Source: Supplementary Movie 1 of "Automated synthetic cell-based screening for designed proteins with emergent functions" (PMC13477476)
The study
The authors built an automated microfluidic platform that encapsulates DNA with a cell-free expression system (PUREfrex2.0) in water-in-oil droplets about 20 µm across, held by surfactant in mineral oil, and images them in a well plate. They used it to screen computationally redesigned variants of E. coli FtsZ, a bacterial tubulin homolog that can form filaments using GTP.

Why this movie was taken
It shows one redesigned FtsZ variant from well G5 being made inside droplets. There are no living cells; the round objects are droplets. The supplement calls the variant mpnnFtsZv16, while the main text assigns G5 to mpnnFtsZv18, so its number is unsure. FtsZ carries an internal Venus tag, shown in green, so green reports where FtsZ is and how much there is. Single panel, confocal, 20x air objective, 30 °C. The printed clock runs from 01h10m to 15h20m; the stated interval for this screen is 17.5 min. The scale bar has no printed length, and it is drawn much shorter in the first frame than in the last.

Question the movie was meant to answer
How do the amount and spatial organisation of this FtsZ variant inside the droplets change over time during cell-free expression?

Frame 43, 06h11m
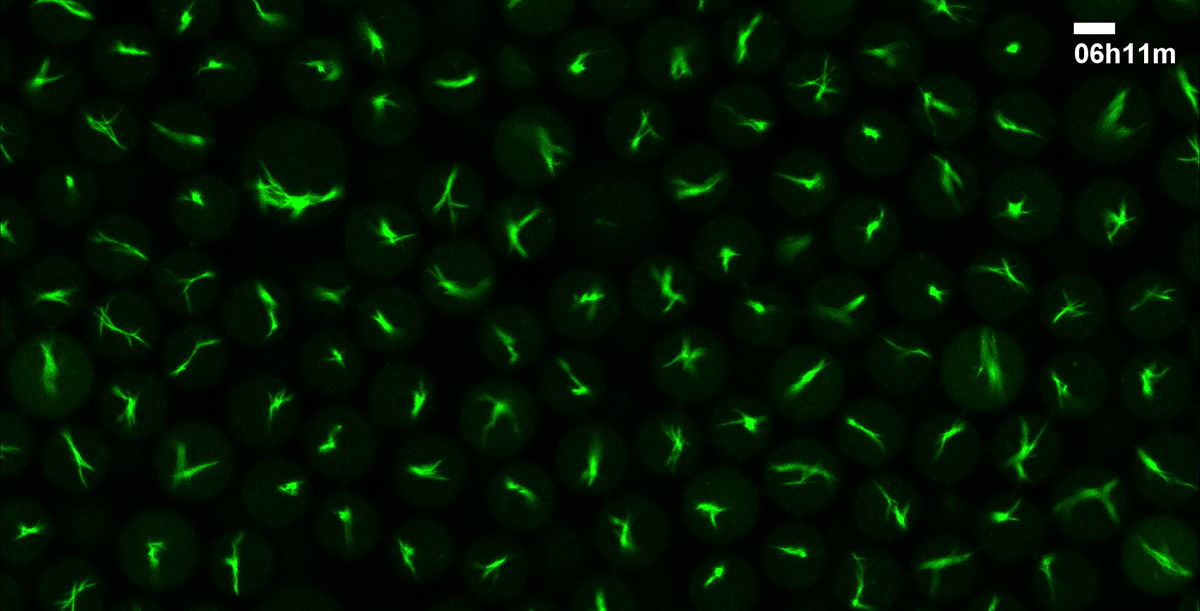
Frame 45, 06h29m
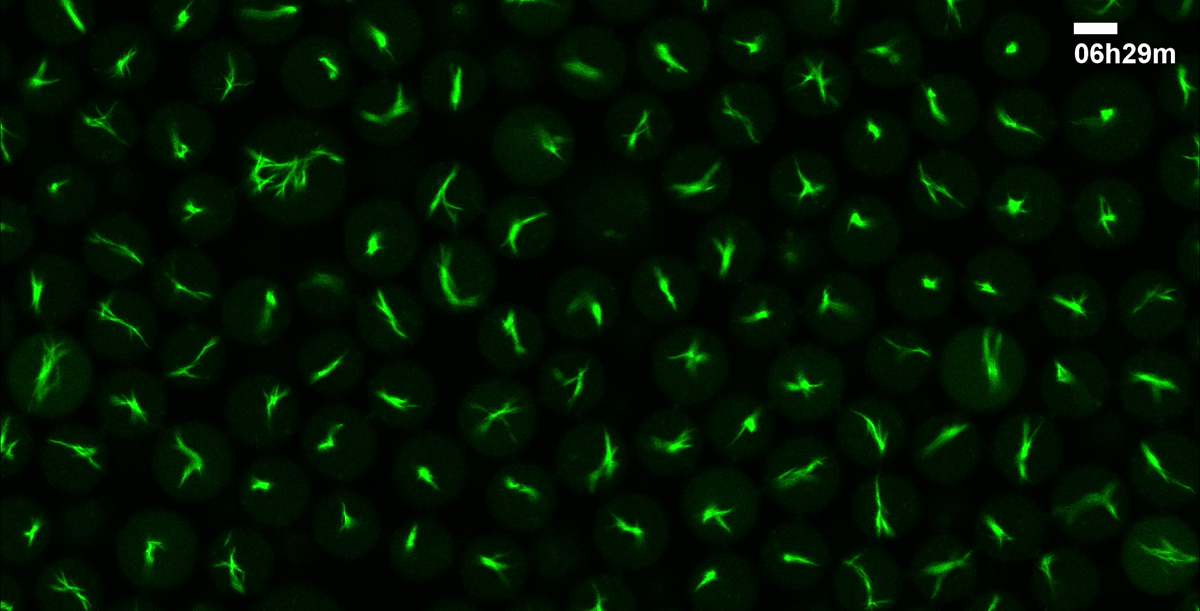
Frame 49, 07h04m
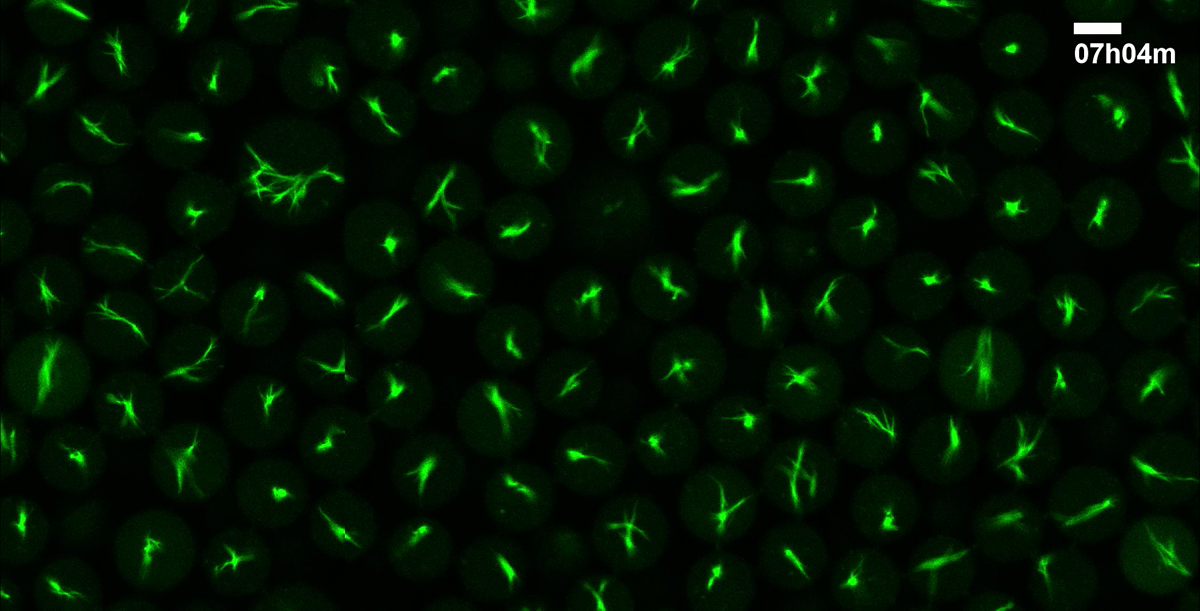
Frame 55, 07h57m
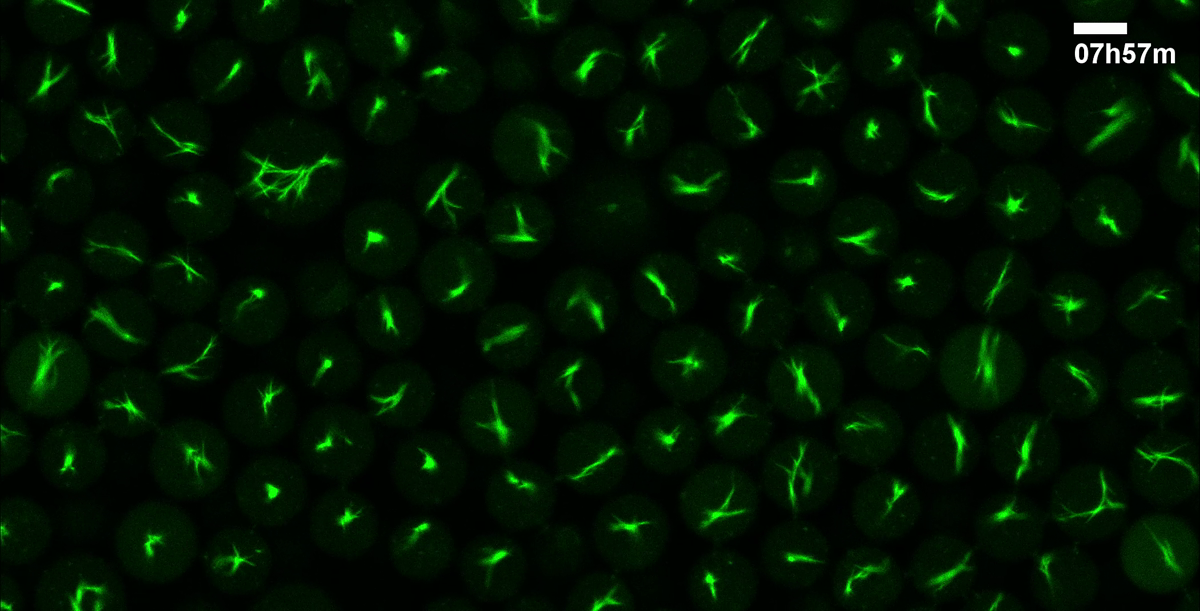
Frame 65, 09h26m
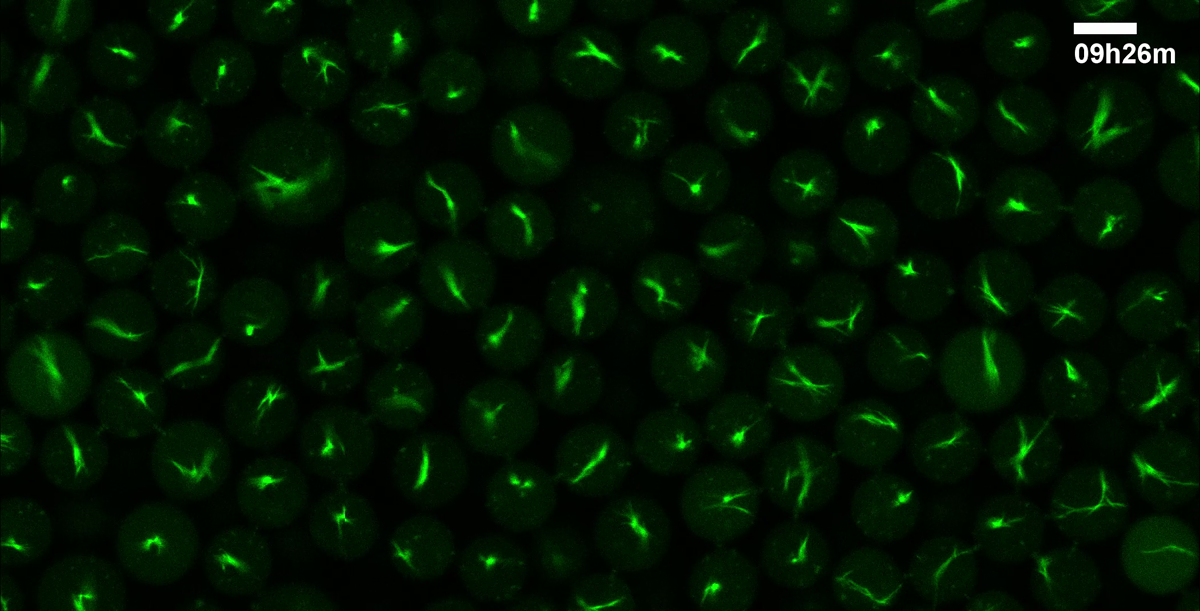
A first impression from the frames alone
Bundle ends point to, and may be held at, droplet-droplet contacts. Seen: the Y-shaped bundle keeps one arm at the contact with its lower neighbour for hours, then its free end swings. The lower-centre bundle sends a tail toward a contact at 8 h 15 min to 8 h 51 min and again points at its bridge at 11 h 30 min. The lower-left droplet's bundle converges on its lower stalk at 12 h 23 min, then points along its upper-right stalk at 12 h 41 min. Inference: contacts may capture filament ends without any stated membrane anchor such as FtsA or ZipA; bundle tips pressing on the interface could instead seed the bridges. I chose these examples by eye, and with several contacts per droplet chance alignment is possible.

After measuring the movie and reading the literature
Some protein bundle ends favour bridged droplet contacts
In one movie of droplets making a redesigned FtsZ with no stated anchor protein, bundle signal sits on average about twice as often as chance at droplet contacts that later carry a glowing bridge, but only 20 of 55 droplets drive this and only 8 of 80 bridged contact sides hold a bundle for over an hour.

What cannot be tested comes first: the paper supplies no second anchor-free time-lapse, no z-stack of this sample and no fast imaging. Everything below is one movie of one variant.

The first reader proposed that bundle ends point at, and may be held by, contacts between droplets, and warned of chance. Two named cases stand. The Y-shaped bundle keeps an arm at its lower contact in 16 of 16 images, frames 37-67, while other parts swing, and the lower-centre tail is a thin strand reaching a contact that later carries a bright bridge. The lower-left case was viewed but not measured. Ordinary bundles turn over between images.

Over all contacts of 80 clean droplets the tendency is weak, depends on the window and is absent at frames 77-99. A split made afterwards, by whether a contact later carries a green bridge (40 of 108), is clearer. At frames 41-61 bundle signal near the rim is 2.4 times the rotation null at bridged contacts (p 0.0002) and not raised at unbridged ones (p 0.85); leaving out the reader's droplets and five more keeps 2.25 times. But only 20 of 55 droplets exceed their own null, and three carry 54% of the excess. Gap-stratified permutation supports frames 41-61 and is mixed at 63-79 and negative at 25-39. Bridge glow is not enough: the inner ring is raised mid-movie yet at null when bridges are brightest, though the outer ring stays raised then.

Signal lasting five or more images is seen at 8 of 80 bridged contact sides, against 2.5% at offset angles and 4 of 136 unbridged sides; two of the eight droplets also hold signal at an unbridged contact. Some of the longest-locked bundles show no end at any visible contact, so contacts do not explain locking in general.

Cause is untested. Ends do not clearly precede bridges: paired tests are not significant and early occupancy does not predict late bridges. A sticky contact could catch ends, or contacts in the focal plane could simply show both; closer pairs bridge more.

The source paper reports contact localisation only with ZipA and uses this movie for disassembly. FtsZ bundles at other liquid interfaces are known. Fast three-dimensional imaging without ZipA, with a dye for the aqueous phase and a Venus-only control, would decide.

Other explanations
1. Chance alignment. Unlikely for bridged contacts as a group (p 0.0002), though several radii, thresholds and windows were tried without correction and the bridged split was post hoc; adequate for unbridged contacts (p 0.85) and for 35 of 55 droplets that do not exceed their null. About 0.15.
2. Bridge light leaking into the rim ring. Against: the excess survives in the inner ring and with a 40-grey-level floor (2.4x, p 0.0007), and late, when bridges are brightest, the inner ring is at null (0.99). For: at frames 95-105 the outer ring is still 1.5x (p 0.008), so late rim signal may be bridge material or puncta. About 0.08.
3. Ends seed bridges. For: mean pre-onset rim occupancy 0.0309 against 0.0131 at gap-matched never-bridged contacts, bootstrap CI 0.004 to 0.034. Against: paired Wilcoxon p 0.28 (rim) and 0.48 (inner); half of the contacts had no earlier rim visit; occupancy at frames 25-49 does not predict the late bridge score (rho 0.002, p 0.99; gap-adjusted 0.11, p 0.25). About 0.15.
4. Focal plane: contacts in the imaged plane show both bridge and bundle end. Gap stratification controls this only partly, and no z-stack exists. It would not easily explain hours-long holding at a contact. About 0.3 as a main contributor.
5. Stiffness and confinement alone: predicts rim contact anywhere, not enrichment limited to bridged contacts. About 0.05.
6. Seam and repeated frames: real in the file, excluded.

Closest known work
PMC13477476 (source, opened) is nearest: with ZipA, FtsZ goes to droplet-droplet interfaces from the onset of expression, in the same platform. What is left as new is a partial, late version without a stated anchor: 40 of 108 contacts bridged, a minority of droplets with ends there.
PMC5057132 (opened, passages): FtsZ bundles collect at liquid-liquid interfaces inside lipid-stabilised droplets and leave as GTP runs out; mentions a zone without FtsZ near the lipid layer in Ficoll droplets. No droplet-droplet contacts.
PMC13725418 (search result only): protein particles link neighbouring oil droplets; no filaments.
PMC11322001 (search result only): designed peptide filaments at cortex or lumen of water-in-oil droplets; not contact-specific.
PMC9106579 (search result only): non-specific adhesion between filaments and condensates.
Searches in checks returned no report of anchor-free FtsZ ends at droplet contacts; the searches cover only open titles and abstracts.

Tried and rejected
Tip angles against all contacts: weak, window-dependent, null at frames 77-99. Tips of unstable bundles within 10 deg: 217 against 193.3 expected, p 0.041. Locked-bundle tips: 2 of 7 droplets against 2.2 expected; too few tips and the Y arm missed, so it settles little. Three-image persistence over all contacts: 12 of the 16 epoch-by-ring tests above p 0.05 and one more at 0.013; significant only at the rim from frame 57. Seeding before bridge onset: paired tests not significant; frames 25-49 do not predict late bridges. Several radii, thresholds and windows were tried without formal correction. The five extra droplets left out in the robustness test were picked by eye. Lower-left droplet viewed, not measured.

